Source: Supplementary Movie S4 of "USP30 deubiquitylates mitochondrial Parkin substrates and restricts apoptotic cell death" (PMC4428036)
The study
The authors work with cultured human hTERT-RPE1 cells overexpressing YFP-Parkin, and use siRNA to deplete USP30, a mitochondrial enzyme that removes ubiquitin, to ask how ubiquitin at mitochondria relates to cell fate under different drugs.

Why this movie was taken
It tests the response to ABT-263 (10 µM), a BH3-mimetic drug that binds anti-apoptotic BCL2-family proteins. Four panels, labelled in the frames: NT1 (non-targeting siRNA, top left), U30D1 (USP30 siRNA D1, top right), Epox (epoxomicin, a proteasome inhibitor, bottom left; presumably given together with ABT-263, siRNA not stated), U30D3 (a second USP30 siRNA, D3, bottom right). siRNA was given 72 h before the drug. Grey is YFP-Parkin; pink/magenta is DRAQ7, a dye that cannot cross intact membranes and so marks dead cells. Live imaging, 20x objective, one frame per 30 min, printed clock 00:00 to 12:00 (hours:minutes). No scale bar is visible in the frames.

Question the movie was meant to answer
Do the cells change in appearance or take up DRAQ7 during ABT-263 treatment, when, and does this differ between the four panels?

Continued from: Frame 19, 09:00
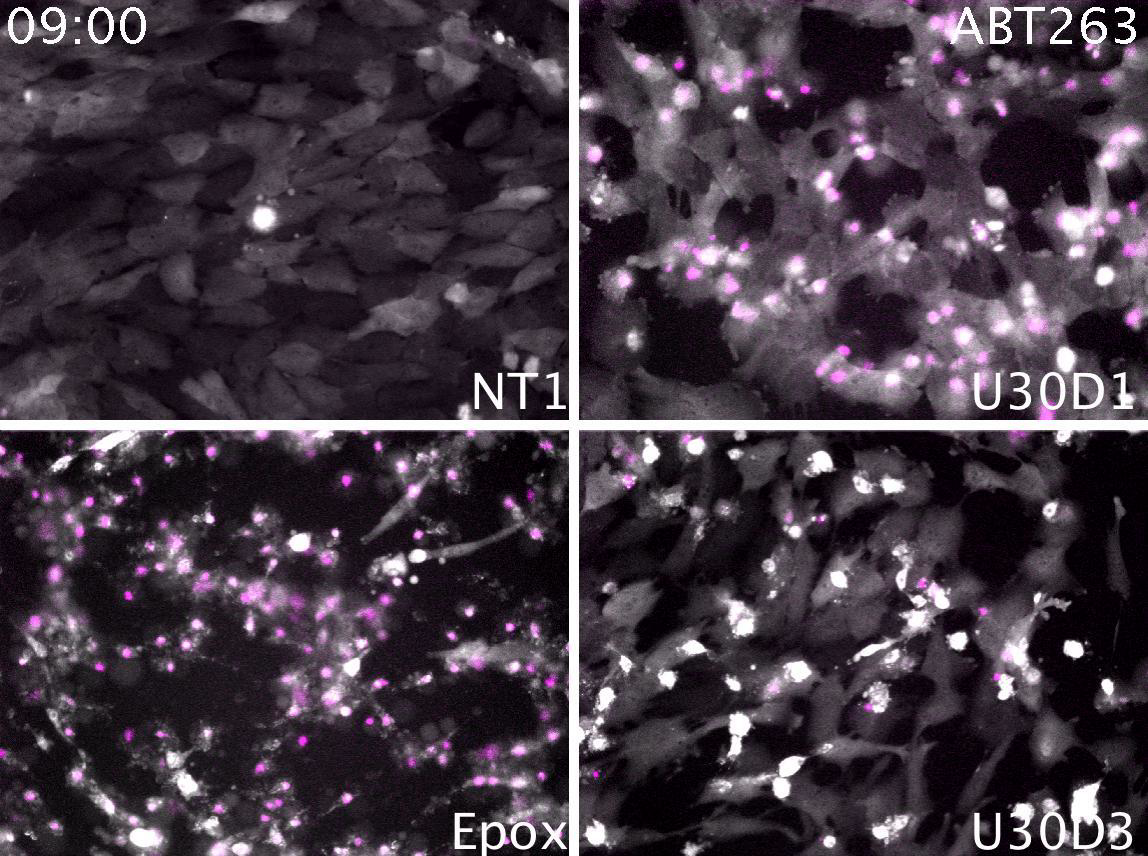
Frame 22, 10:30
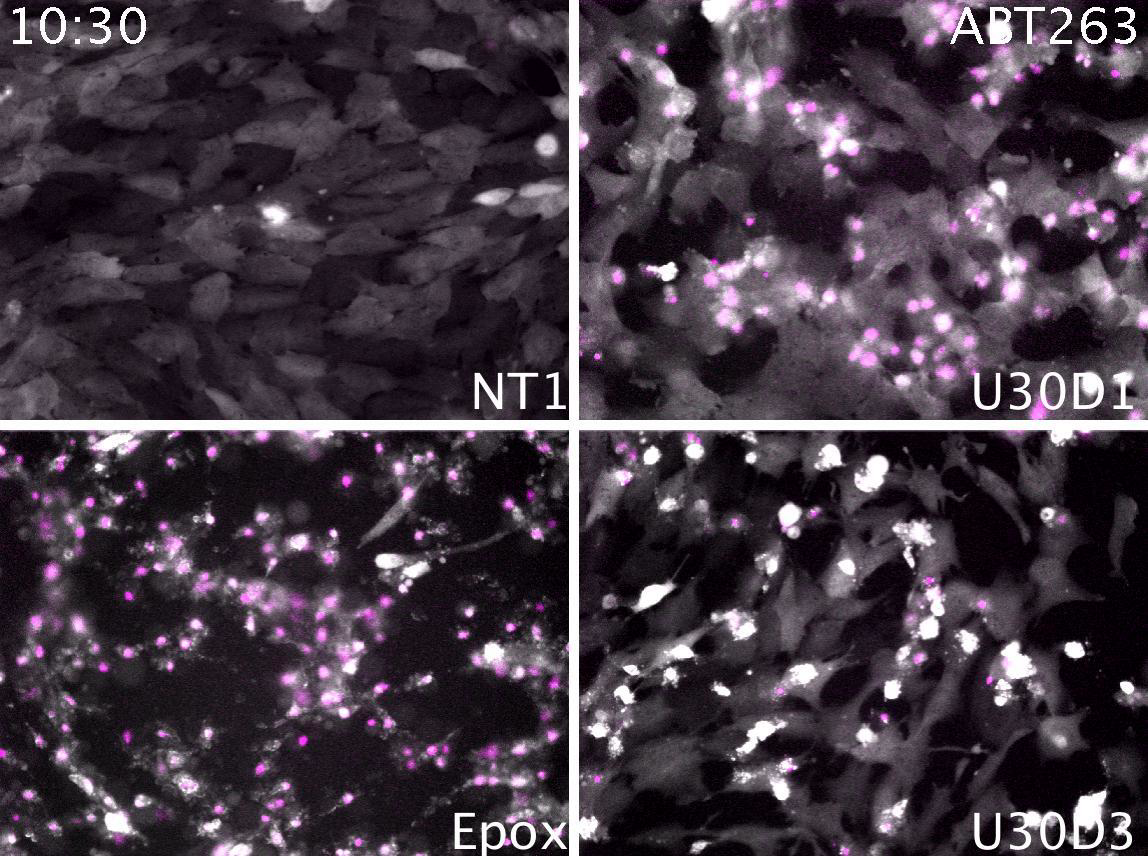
NT1 cells proliferate under ABT-263, while USP30-depleted cells keep crossing the apoptotic threshold. Near NT1's right edge, a bright cell rounds up by 10:00 and is two elongated daughters by 10:30. A rounder neighbour has stayed round since 09:30, so it could be in prolonged mitosis or dying. The central corpse becomes irregular but still shows no clear DRAQ7.

Not every cell that shrinks in U30D3 need be dying: one spread cell narrows through 09:30 and 10:00 and is a bright, compact spindle by 10:30 without blebbing, so it may be rounding for mitosis or committing slowly. Near the top, an older corpse and a second body that had appeared beside it press into one blebbed mass, which then gains a smooth, balloon-like bulge, probably swelling before rupture. DRAQ7 climbs to about twenty bodies, still far fewer than in U30D1.

U30D1 adds roughly ten more DRAQ7-positive bodies; its corpses dim in YFP-Parkin, consistent with leakage, while survivors spread to close the lower central gap. Many survivors thus remain motile, perhaps protected by MCL-1.

In Epox, a late adherent cell contracts into a compact cluster between 10:00 and 10:30. One of the two elongated cells also gives way: bright material gathers at its end and the rest thins to a strand by 10:30.

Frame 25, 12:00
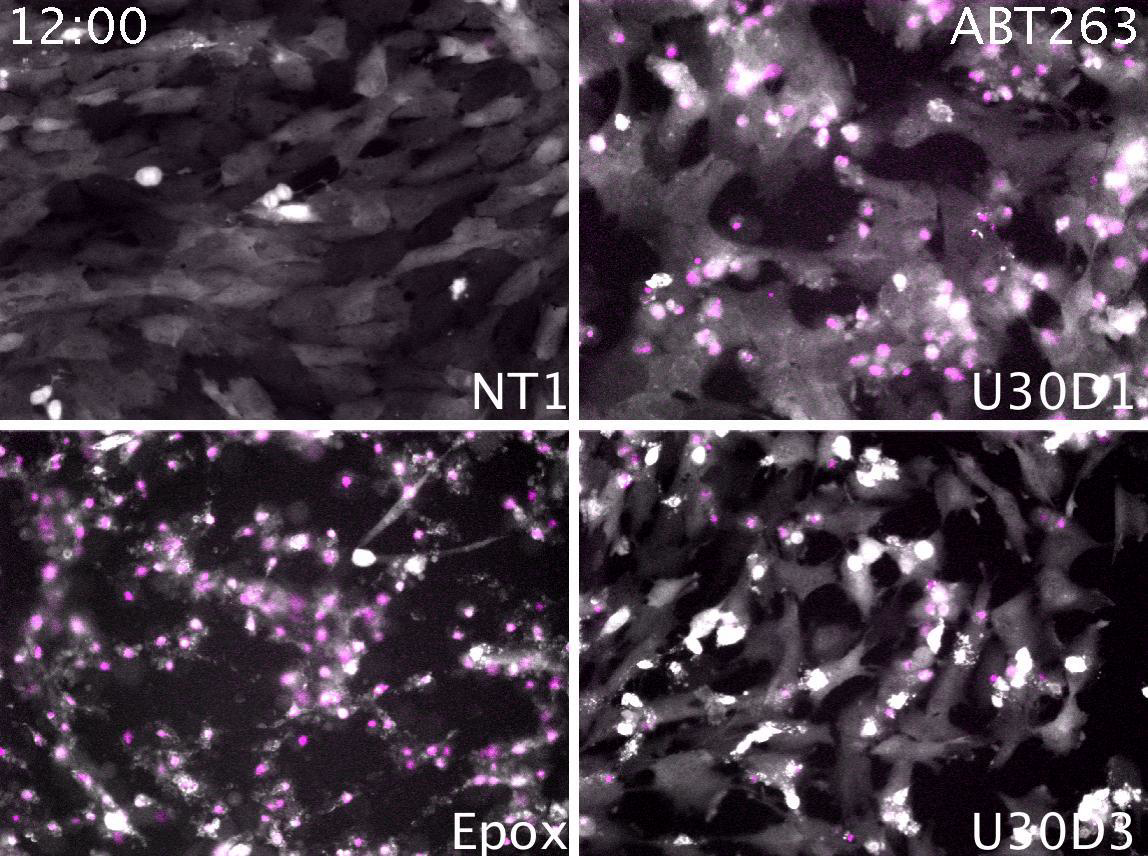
By 12 hours, ABT-263 has sorted the cells, probably by how close they stood to the apoptotic threshold: Epox died fastest and most completely, both USP30-depleted populations died in part, and NT1 remains largely alive. In U30D1, late commitment continues: two bleb clusters appear by 11:30, and where one stood, a compact body remains at 12:00. Survivors spread between the DRAQ7-positive corpses.

In U30D3, rupture is catching up with collapse: DRAQ7-positive bodies rise from about 20 to just over 30, while U30D1 has levelled off. The balloon-like bulge pales by 11:00 and disappears by 11:30, supporting swelling and leakage, though it shows no clear DRAQ7. The compact spindle rounds up by 11:00, and two respreading cells stand there at 12:00, so it probably divided; some U30D3 cells still cycle.

NT1 shows new round cells and a pair, probably dividing, plus one irregular cluster that looks apoptotic. The cell near the right edge that stayed round until 11:30 is flattening at 12:00, so it was probably in a slow mitosis of at least two hours. DRAQ7 stays at one or two faint spots. In Epox, one elongated cell still carries its DRAQ7 spot and the other is a thin strand, so hardly any cell looks convincingly alive.

USP30 loss probably lowers the threshold, but without drug-free controls the movie cannot separate sensitisation from knockdown or epoxomicin toxicity.

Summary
ABT-263 blocks BCL-2, BCL-XL and BCL-W. From other work, this lets BAX/BAK permeabilise mitochondria and activate caspases unless proteins such as MCL-1 still hold them back. The RPE1 cells probably responded according to how close they stood to that threshold. At 00:00 most were attached, with diffuse YFP-Parkin and little DRAQ7. The first U30D1 cells blebbed by 00:30, many more collapsed by 01:30, and U30D3 cells followed from 02:30 to 03:00, each losing cells one by one. Epox cells began blebbing at 02:00, fragmented en masse by 03:00 and lost most of their layer by 06:00. Shape change came before membrane rupture: DRAQ7 rose in U30D1 from about 04:00 and in Epox from 05:00, climbing steeply there by 07:30, while corpses dimmed as YFP-Parkin probably leaked out. U30D3 corpses mostly excluded the dye until late. NT1 cells kept dividing, with only occasional apoptotic collapses. By 12:00 both USP30-depleted populations still contained spread survivors, while Epox retained almost none: of its last two elongated cells, one carried a DRAQ7 spot and the other had thinned to a strand.

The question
Yes: cells shrink, bleb and then take up DRAQ7, and the panels differ. Collapse is clear by 03:00 in U30D1, U30D3 and Epox, but NT1 stays nearly intact to 12:00 with at most one or two faint DRAQ7 spots. DRAQ7-positive bodies reach 30 to 40 in U30D1 by 06:00 and more than 70 by 12:00, and more than 100 in Epox by 09:00; U30D3 reaches only about 30, and only at 12:00. The movie answers the descriptive question clearly. It only partly supports USP30 loss as the cause: two siRNAs agree in direction, but U30D1 cells looked abnormal at 00:00, a few U30D3 cells were already dead, and there are no drug-free panels. Companion movies with the related drug ABT-737 point the same way, though control cells die more there. Epox cannot separate epoxomicin toxicity from synergy, and its siRNA is unstated.

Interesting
1. In U30D1, DRAQ7 uptake trails collapse by roughly two to three hours, whereas in U30D3 it trails by about five or more and corpses stay bright. Rupture machinery, such as NINJ1 or gasdermin E, may differ, or U30D1 cells may have started sicker. The difference is fairly clear here, and with ABT-737 U30D3 also lags, but it nearly catches up by 12:00. The cause is unknown; bright YFP could mask dye. Test: track single cells with a caspase reporter and DRAQ7, with USP30 rescue and NINJ1 knockdown.

2. Epox cells scatter into many blebs, while U30D1 cells bleb only briefly and mostly end as compact bodies. Stronger caspase and ROCK1 activity, or firmer adhesion in a dense layer, could explain this. The contrast is clear, the mechanism a guess. Test: match density, inhibit caspases or ROCK, and measure NOXA and MCL-1.

3. Many U30D1 survivors keep crawling among corpses at 12:00. They may hold more MCL-1 or have escaped knockdown. Survival to 12:00 is certain, lasting resistance is not. Test: add an MCL-1 inhibitor, stain survivors for USP30 and MCL-1, and compare sister-cell fates.

